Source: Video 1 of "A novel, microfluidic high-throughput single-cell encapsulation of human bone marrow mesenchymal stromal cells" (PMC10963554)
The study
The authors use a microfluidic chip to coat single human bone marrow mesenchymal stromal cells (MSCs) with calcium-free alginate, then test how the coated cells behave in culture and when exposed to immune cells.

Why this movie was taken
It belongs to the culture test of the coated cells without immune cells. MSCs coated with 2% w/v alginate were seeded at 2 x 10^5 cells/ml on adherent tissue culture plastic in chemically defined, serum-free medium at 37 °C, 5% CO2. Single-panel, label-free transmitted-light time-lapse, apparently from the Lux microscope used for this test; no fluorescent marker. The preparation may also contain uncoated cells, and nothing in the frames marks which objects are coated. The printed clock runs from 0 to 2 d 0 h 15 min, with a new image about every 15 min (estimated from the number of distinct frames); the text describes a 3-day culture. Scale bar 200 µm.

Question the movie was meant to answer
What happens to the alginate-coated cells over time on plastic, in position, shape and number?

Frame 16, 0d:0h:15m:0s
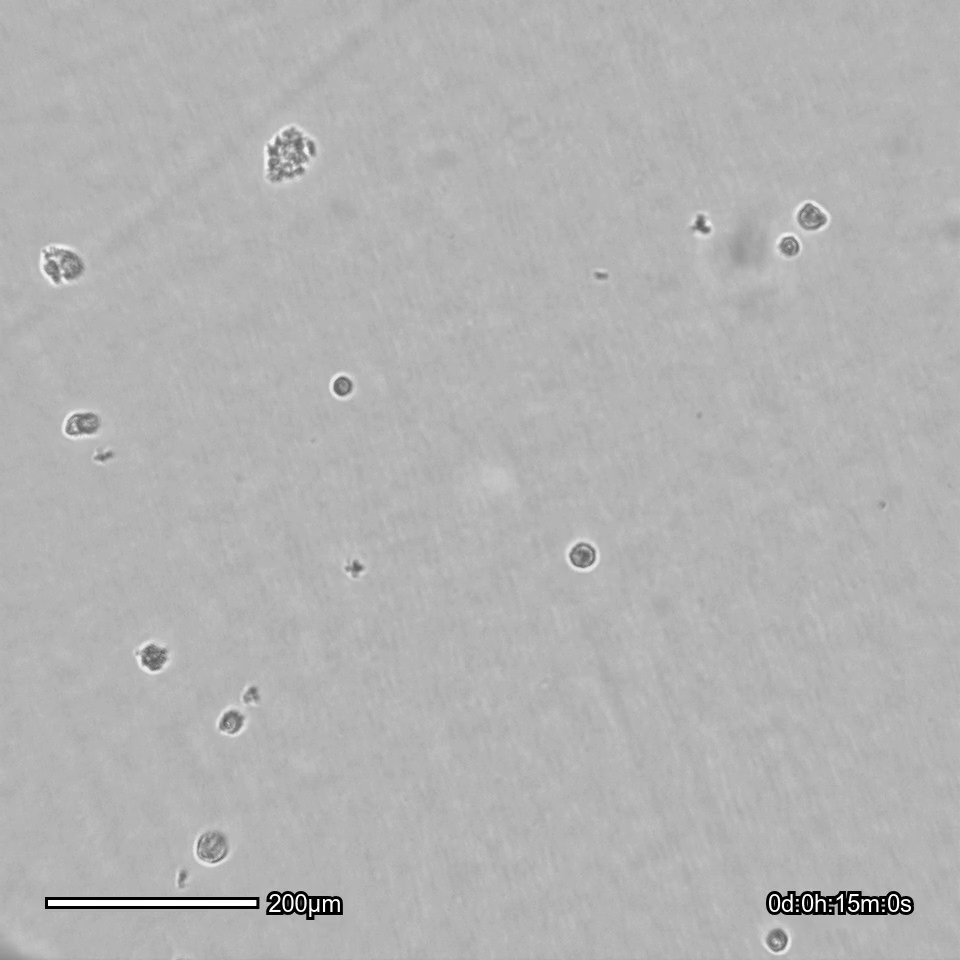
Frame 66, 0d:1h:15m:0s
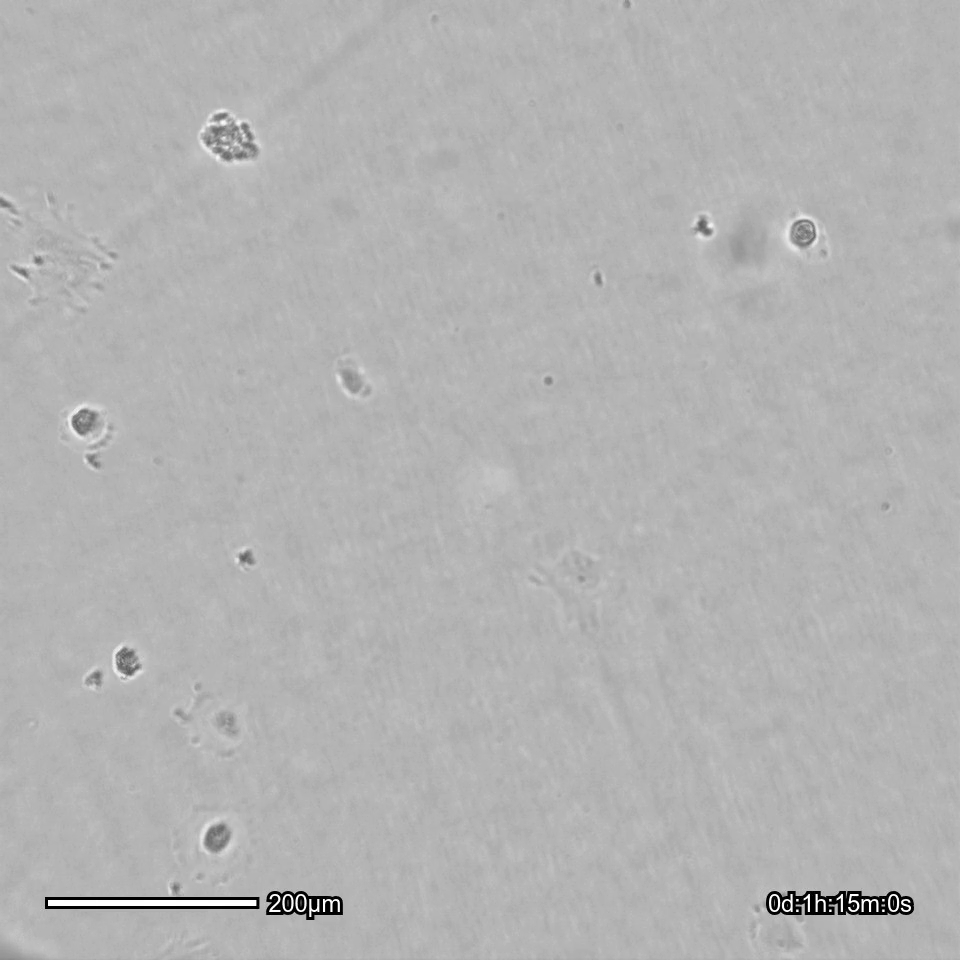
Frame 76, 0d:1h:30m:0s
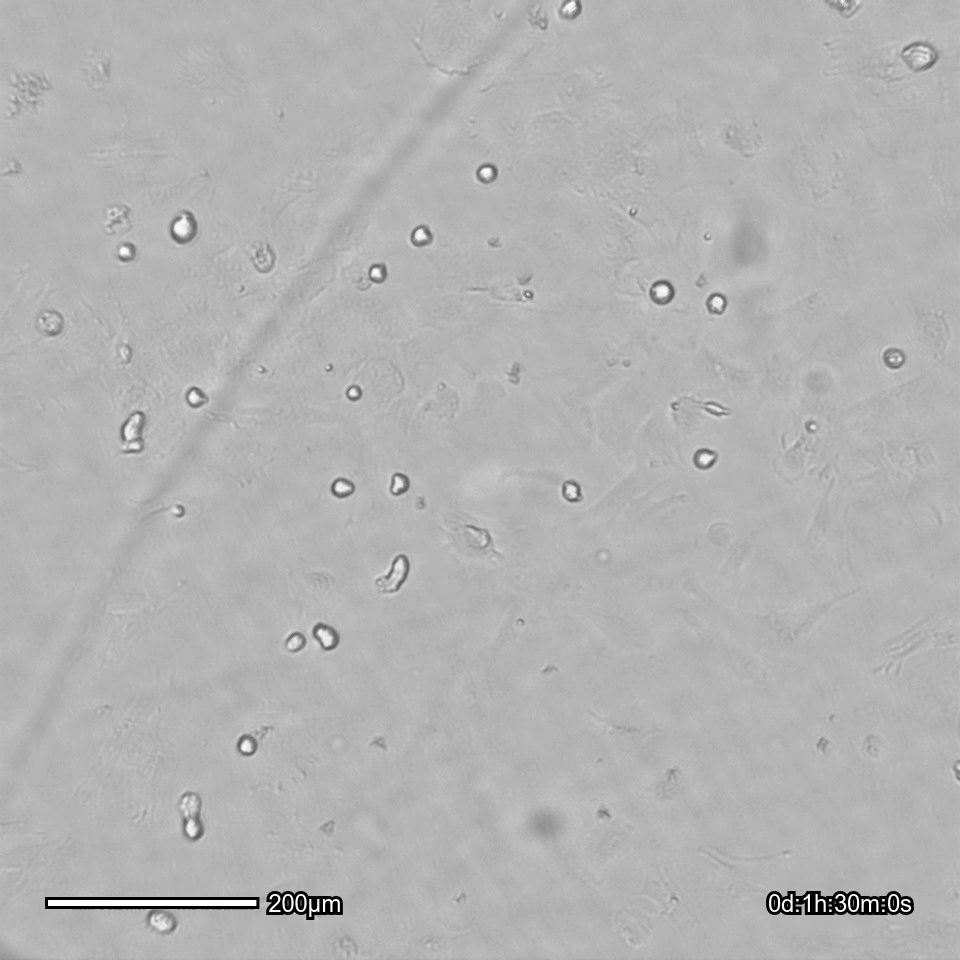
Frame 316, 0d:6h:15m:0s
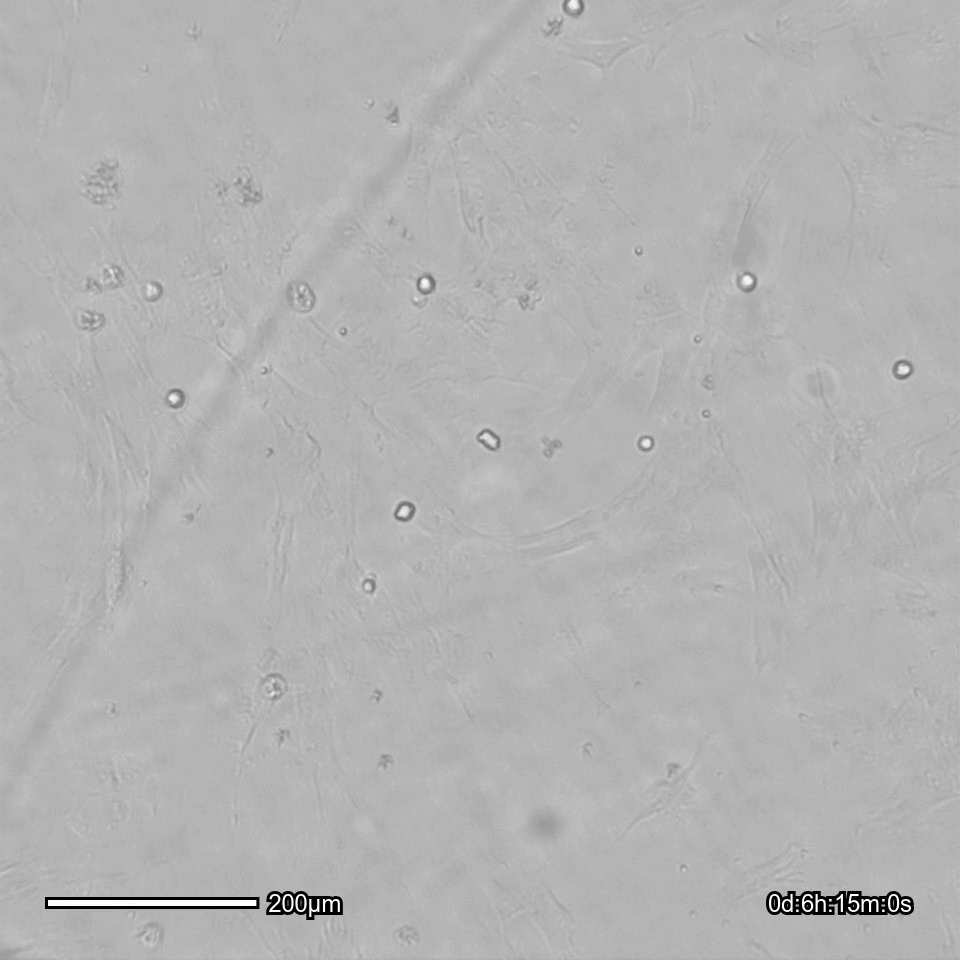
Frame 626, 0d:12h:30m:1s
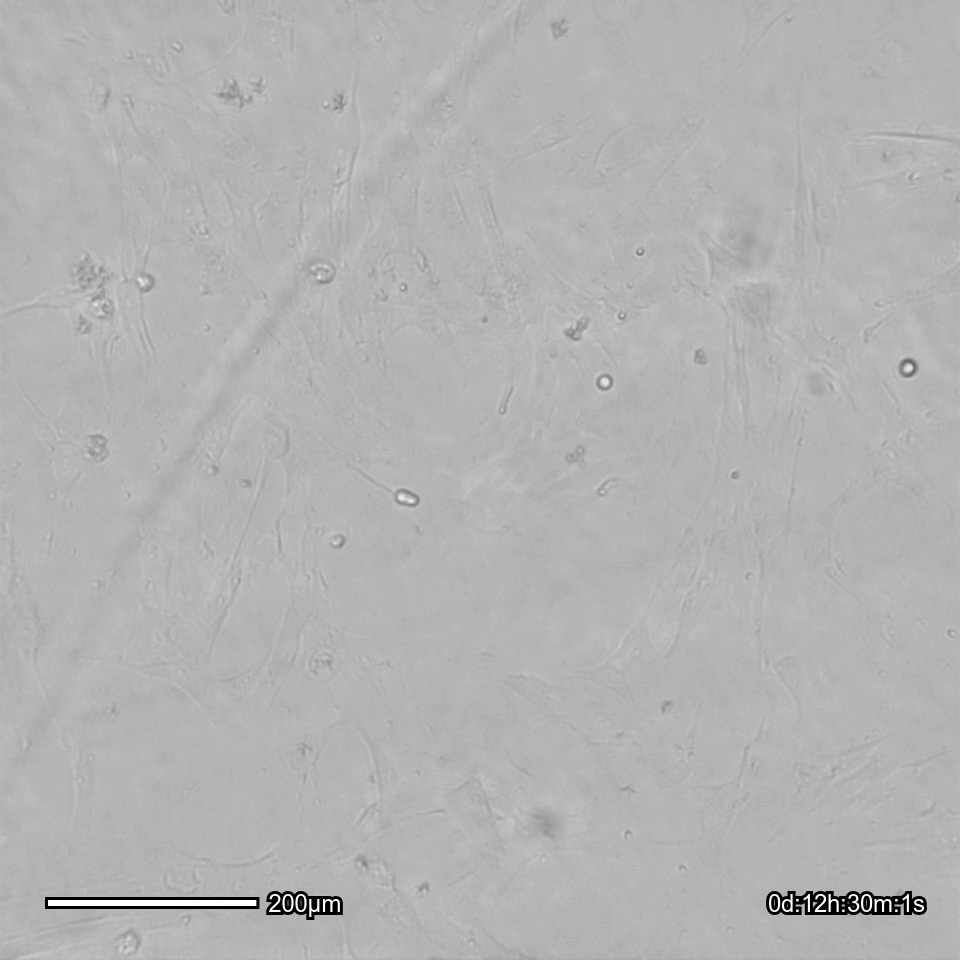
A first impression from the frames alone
Bright round cells turn granular within one image: late spreading or a series of deaths?. Seen: refractile cells fall from about twenty to about three. Many lose their bright edge within one 15-min image and leave a granular disc or patch in place, and some of these stay granular for hours. The notes read most as attachment and flattening. Established: sudden loss of refractility with a granular remnant is also how membrane rupture can look. Inference: the fall probably mixes late spreading with death, which would change the viability reading of a coated preparation.

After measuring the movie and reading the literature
Most fading round cells seem to flatten
In one field of a stem-cell culture, 15 bright round cells lost their brightness within about eight hours: six clearly flattened onto the plastic and four probably did, three left a small grainy body that may be a dead cell, and two could not be followed.

What is missing comes first. No death dye or alginate label was used and only one field shows this, so whether any of these cells is alive, dead or coated is untested.

The fall in bright round cells is real: 23 at 1.5 h, 4 at 8 h, 3 by 10-12 h. It is not focus or brightness, because each cell goes at its own time while neighbours keep their rims and the noise stays steady.

Of 21 objects followed, 15 were lost in the window, and I judged each fate by eye. Six of 15 clearly flatten. Cell 22 is the clearest: a two-lobed bright body bubbles, opens into a ring with a bright cap, and is a wide faint sheet about 40-45 minutes later. Four more probably flatten, but larger crops made me less sure of them: one lies over an older outline, one leaves a faint patch that does not clearly grow, one drifts into a dust shadow and one merges with neighbours. Two of 15 leave nothing I can trace.

Three of 15 leave a compact grainy body. One becomes speckled within about an hour, stays compact for many hours and ends as a clump in a faint ring. One shrinks to a star-shaped clump. The third is less sure. They look dead, but that is inference. The discs at the left were already grainy at frame 76 and are not new events.

The reader took sudden dimming as a possible sign of rupture. Ten of 15 losses do drop to half contrast or less in one image, but the three remnant cells are not among them. The test is weak, as a grainy remnant keeps contrast high and the value changes with the window. My automatic area measurement failed to show growth reliably, so flattening rests on the pictures. Engulfment by a neighbour also stays open for some cells: a thin process touches cells 7 and 10 as they dim.

So the reader's mixture is probably right in kind, with clear or probable flattening in 10 of 15 and possible death in 3 of 15. No viability figure can be drawn. Blebbing at the start of spreading is known in fibroblasts (PMC2581916), and the source paper reports spreading from this video without a time course. What is left is the timing in this preparation.

Two cautions remain. The field changes between frames 66 and 76. And these cells measure about 16 um, between the paper's uncoated and coated sizes, and look like the uncoated cells of Fig. 4a, so they may not test escape from a capsule. Video 2 cannot serve as a control.

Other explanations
1. Mostly deaths by membrane rupture, about 0.07. For: abrupt step in 10 of 15; cell 7 patch stays faint and granular; 4 'probable' and 2 untraced losses could hide deaths. Against: 6 of 15 clearly widen. The 3 remnant cells are not among the 10 abrupt ones, so abruptness does not mark death here; but a textured remnant itself keeps contrast up, so this is weak.
2. A death minority (3 of 15, one less sure) beside spreading: about 0.7, part of the best explanation. Untested.
3. Engulfment by, or movement under, a spread neighbour: about 0.15 for some losses. For: a thin bright process touches cells 7 and 10 in the image of loss; disc A ends as a clump in a ring; MSCs engulf dying cells (PMC10349065). Against: the process may be the cell's own, no uptake is seen, a swollen ghost would look alike.
4. Detachment: about 0.2 for cells 2 and 16 only.
5. Focus or brightness artefact: under 0.03.
6. Mitotic rounding: about 0.05; cells stay round for hours and no daughter pairs are seen at loss.
7. Shedding of an alginate shell: cannot be tested; no shell is resolved.

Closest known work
PMC2581916 (opened), nearest: fibroblast spreading begins with non-apoptotic blebbing, then fast isotropic spreading. Same: blebbing round cell becoming a thin disc (here 18, 19, 22). Differs: 2 s imaging, no delay of hours, no coated preparation. Left as new: only the staggered timing and the rough split of fates in this preparation.
PMC10963554, the source (opened): cells adhere and put out lamellipodia; no time course or fate split.
PMC10349065 (opened): MSCs engulf dying cells, leaving a void; bears on rival 3.
PMC10871001 (opened in passages): alginate/gelatin-coated single MSCs still grow adherent; no time-lapse fates in the passages read.
PMC3942626 (not opened; search abstract only): attachment and spreading start directly after seeding.

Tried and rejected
Automatic patch area: came out against a clean result; the mask merges with neighbours and loses thin sheets (cell 22: 48->62->22 um), and disc A varied 27-73 um, so neither growth nor constant area is claimed from it. Whole-field texture, 0.27-0.36, flat in the window: does not support more spreading, nor test it. Abrupt drop as a death sign: does not separate the classes. Template following drifted off discs A and B; A was re-centred by hand. Track 9 as a loss: rejected, a similar body reappears as track 26. Contrast after loss for 19 and 20 is contaminated by their neighbours. Video 2 as control: unusable. Cells 3 and 7, first called clear, were moved to probable after larger crops.

